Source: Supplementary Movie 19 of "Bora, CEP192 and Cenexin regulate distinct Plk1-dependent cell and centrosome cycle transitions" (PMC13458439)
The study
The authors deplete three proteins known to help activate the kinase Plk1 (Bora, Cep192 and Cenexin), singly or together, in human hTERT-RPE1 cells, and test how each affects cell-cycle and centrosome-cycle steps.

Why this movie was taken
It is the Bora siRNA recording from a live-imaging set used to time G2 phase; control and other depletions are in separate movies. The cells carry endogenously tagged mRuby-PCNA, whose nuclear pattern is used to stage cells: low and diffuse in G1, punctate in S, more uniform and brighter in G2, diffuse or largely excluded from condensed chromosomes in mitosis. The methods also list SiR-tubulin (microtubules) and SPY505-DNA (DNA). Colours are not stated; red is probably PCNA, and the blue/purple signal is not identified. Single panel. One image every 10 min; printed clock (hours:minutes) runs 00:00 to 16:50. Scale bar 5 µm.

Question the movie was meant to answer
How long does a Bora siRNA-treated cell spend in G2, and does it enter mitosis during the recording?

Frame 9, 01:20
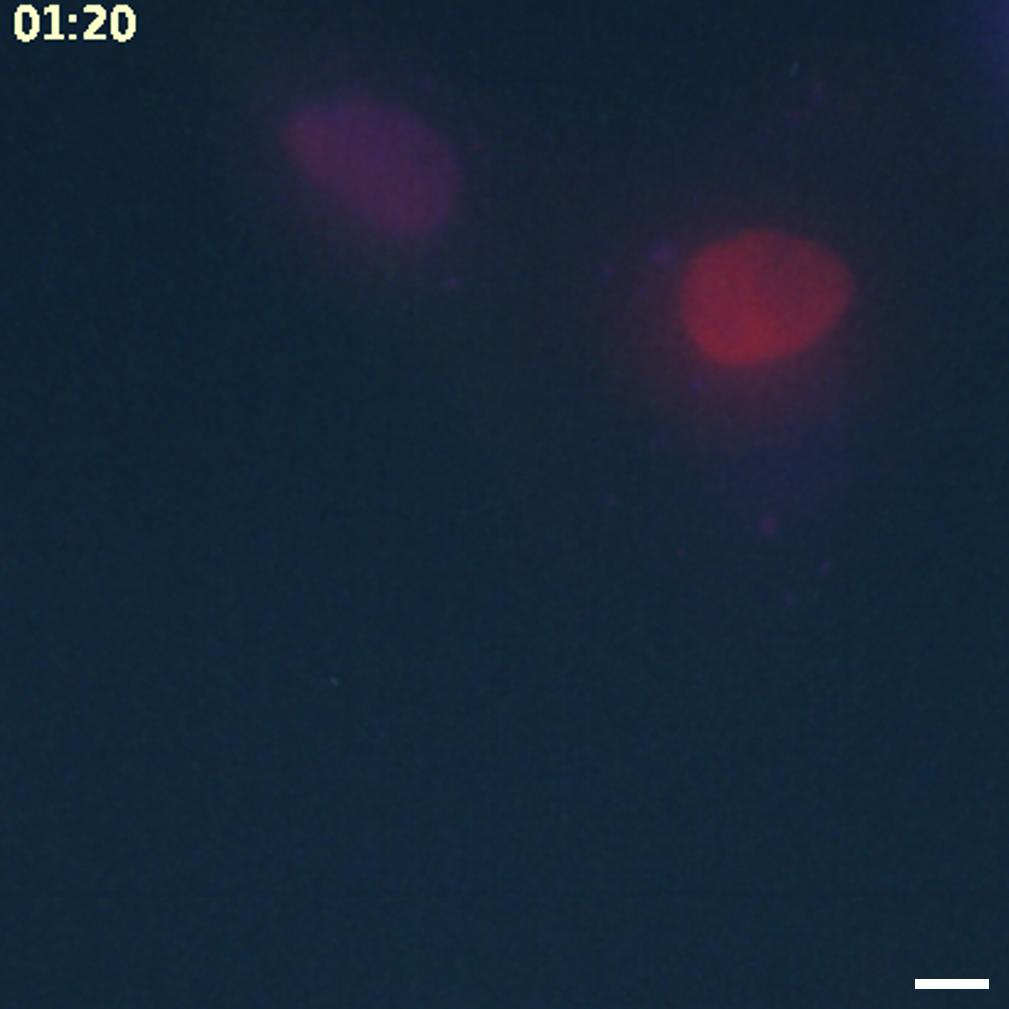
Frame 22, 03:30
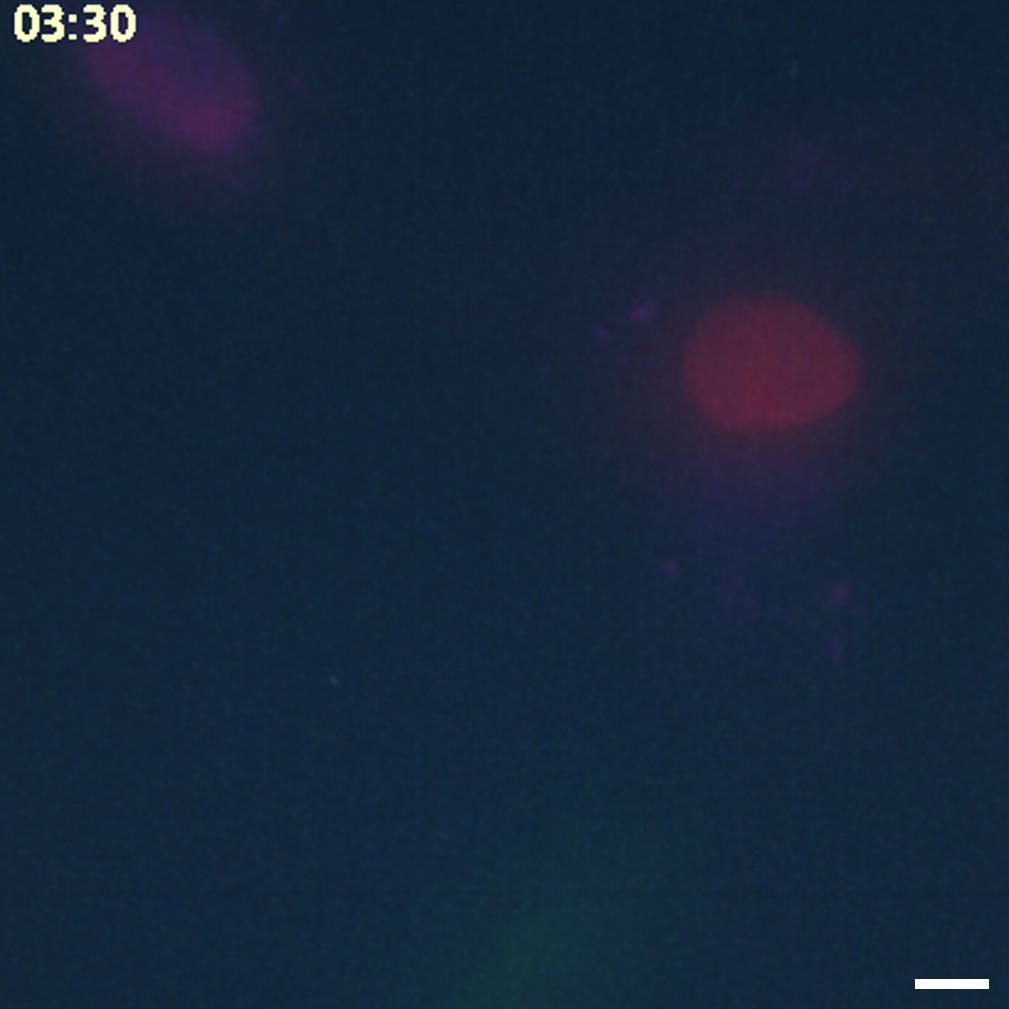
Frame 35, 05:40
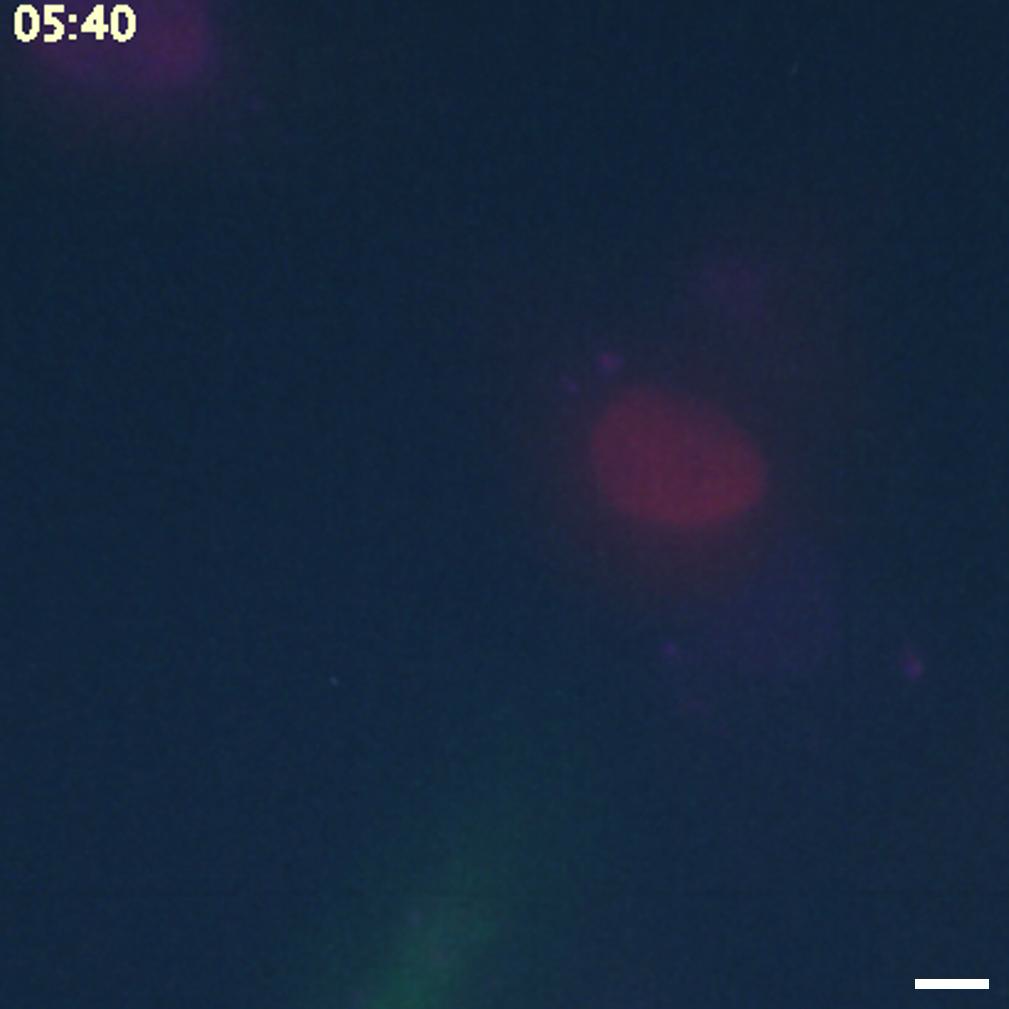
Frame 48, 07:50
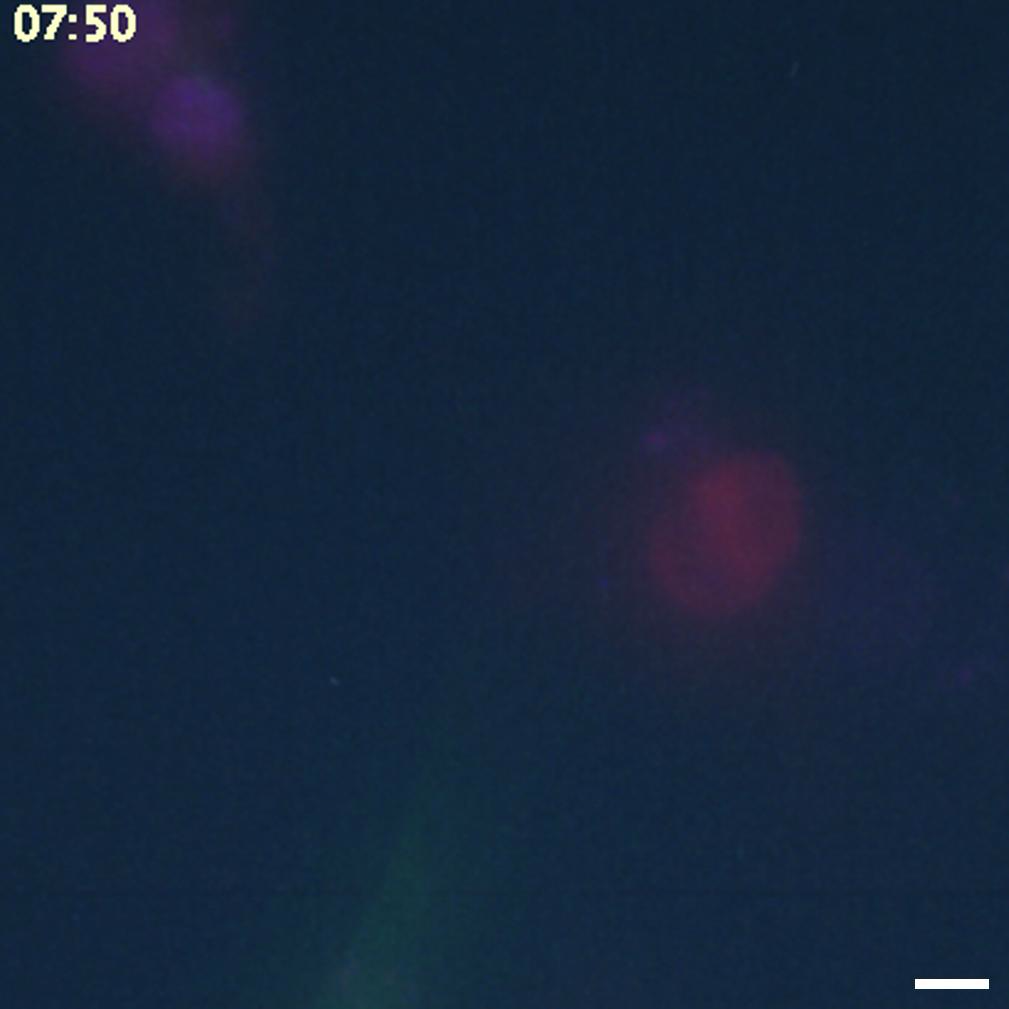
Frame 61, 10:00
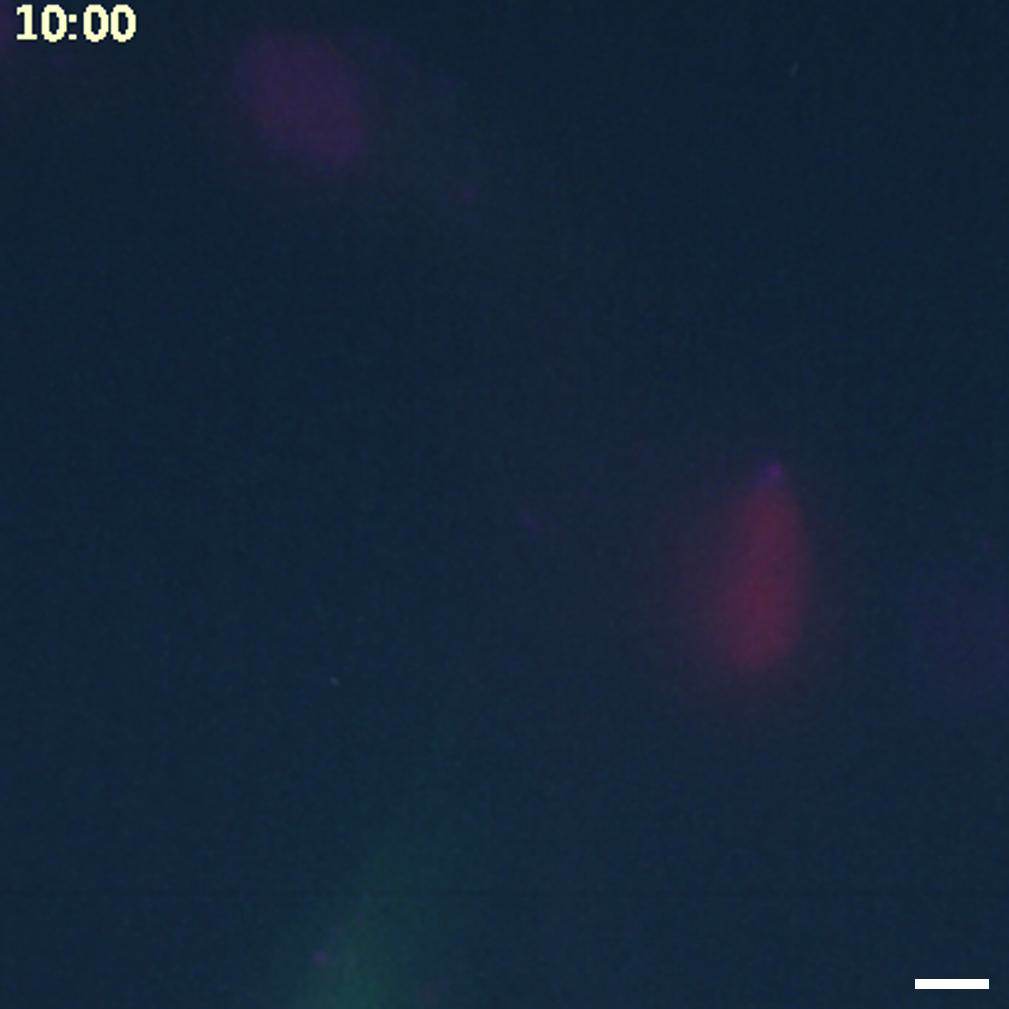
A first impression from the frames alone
G2-like state lasts at least 16 hours with no mitotic entry. Frames: the last PCNA focus is gone by 00:40. PCNA then stays nuclear and focus-free until 16:40, with no rounding, envelope opening or chromosome separation. The control companion cell took about four hours. Known: Bora helps Aurora A activate Plk1, which promotes Cdk1-cyclin B activation. Inference: this looks like a block or an exit from the cycle more than a modest delay, and Cep192 and Cenexin did not visibly rescue entry in this cell. PCNA alone cannot separate arrested G2 from a non-cycling state with replicated DNA.

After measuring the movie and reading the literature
Long G2 after Bora loss, already reported
One Bora-depleted cell stays for about 16 hours in the gap between copying its DNA and dividing, a typical delay for this treatment that the paper already plots, and in the movie's last frame its nucleus crumples in a way that may or may not be the start of division.

Two things cannot be settled here: what happened after 16:50, and why this cell was slow. There are no later frames, no rescue of G2 length, and no Plk1, cyclin B1 or p21 readout.

Cells copy their DNA in S phase, pause in G2, then divide. Bright PCNA dots mark copying; their loss marks the start of G2. The first reader saw a Bora-depleted cell stay dot-free for 16 hours and suspected a block or an exit from the cycle.

The observation holds for the one cell followed. Dots are gone by 00:30 and return in 0 of 96 later frames. Synthetic dots of half the nuclear brightness were recovered in every test frame despite fading, but fainter ones were often missed. The nucleus stays intact through 16:30, with a temporary shrinkage around 10:00 to 12:30. The control cell shows a spindle at 04:30.

The interpretation is partly right. This is the siBora row of Fig. 3D, and Fig. 3E plots 69 such cells: 13.99 +/- 6.48 h against 4.59 +/- 1.32 h in 83 controls. At 16 to 17 h this cell is ordinary. The delay is more than modest, but the population is slowed rather than sealed off: over half of Bora-depleted cells reach mitosis in Fig. 6G, and one neighbour in this field divides. That co-depleting Cep192 or Cenexin adds no further G2 delay is also stated. Acute Bora loss and Plk1 inhibition give related delays in published work.

The neglected part is the end. In the last 20 minutes the nucleus jumps about 25 um and folds to about half its smallest earlier area, with total PCNA conserved. The paper scores mitosis by PCNA leaving chromosomes; here it becomes more concentrated (2.6 to 4.5), the reverse of the control mitosis (2.8 to 1.9). The triple-depleted cell ends similarly. Evidence against collapse exists: a dividing neighbour also reaches ratios of 2.4 to 2.5, PCNA and DNA overlap less here than just before, total DNA signal does not rise, and tubulin is too dim to exclude a spindle. I put collapse at about 50%, mitotic entry at 35%, reversible folding at 15%.

Verdict: real, ordinary and already in the source paper. What is left is a question about two final frames among five G2 movies, which the uncropped 48 h recordings could answer.

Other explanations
For the 16:50 end state (one frame; the three sum to 100%):
(1) Collapse, death or detachment from interphase, about 50%. For: sudden 25 um retraction, folded nucleus, PCNA concentrated (nucleus/ring 2.6 to 4.5) where control mitosis falls 2.8 to 1.9, no spindle seen; Movie 25 ends similarly (2.5 to 3.2, partly saturated). Against: no death marker; and the ratio is not decisive, since the dividing neighbour gives 1.7 in frames 43-44 but 2.4-2.5 in frames 47-48, as high as interphase. PCNA-DNA correlation also falls here, 0.63 to 0.42, which could mean partial separation from chromatin (control mitosis 0.89). A weak green haze lies beside the nucleus, so tubulin staining is too dim to exclude a spindle.
(2) Mitotic entry at 16:50, about 35%. For: compact brighter DNA, cropping there, the points just listed. Against: PCNA still concentrated in a smooth folded body.
(3) Reversible folding during retraction, about 15%. For: an earlier reversible area fall to 15,353 px.
For the preceding 16 h: exit from the cycle with replicated DNA, about 10%, not testable with PCNA; Fig. 6G disfavours it as the general fate. Light or dye toxicity cannot explain the control difference but could explain the collapse. Cell swap or stage jump: excluded.

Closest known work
PMC13458439 (source, opened): nearest; same cell and same result, quantified in 69 cells. Nothing about the long G2 is left as new; only the meaning of the last frame is not discussed in the passages I read. 
PMC7997955 (opened): auxin loss of Bora in DLD1 delays mitotic entry at least 4 h, partly rescued by wild-type Bora; different cells, shorter delay. 
PMC11962124 (opened): Plk1 inhibition delays or prevents entry, variably; 8% of RPE1 enter at higher doses, and others stay in a prophase-like state with condensing chromosomes and intact envelope; a drug, not Bora. 
PMC4742190 (abstract only): Plk1 inhibitors block entry in RPE1 and cancer lines with non-genetic heterogeneity. 
PMC7812317 (abstract only): cyclin A2 activates Plk1 through Bora.

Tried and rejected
Late return of foci: 0 of 96 frames once the nuclear edge is excluded, with spike-in control. Nuclear growth suggesting re-replication: none, though area dips and recovers in frames 60-76. Stage jump or cell swap at 16:40: rejected. 'Recording ran out at 16:50': rejected, recordings ran 48 h. PCNA ratio as a clean mitosis test: weakened by the dividing neighbour, whose ratio is low in frames 43-44 but 2.4-2.5 in 47-48. One search for cell death after Bora loss returned no matching report in its abstracts.

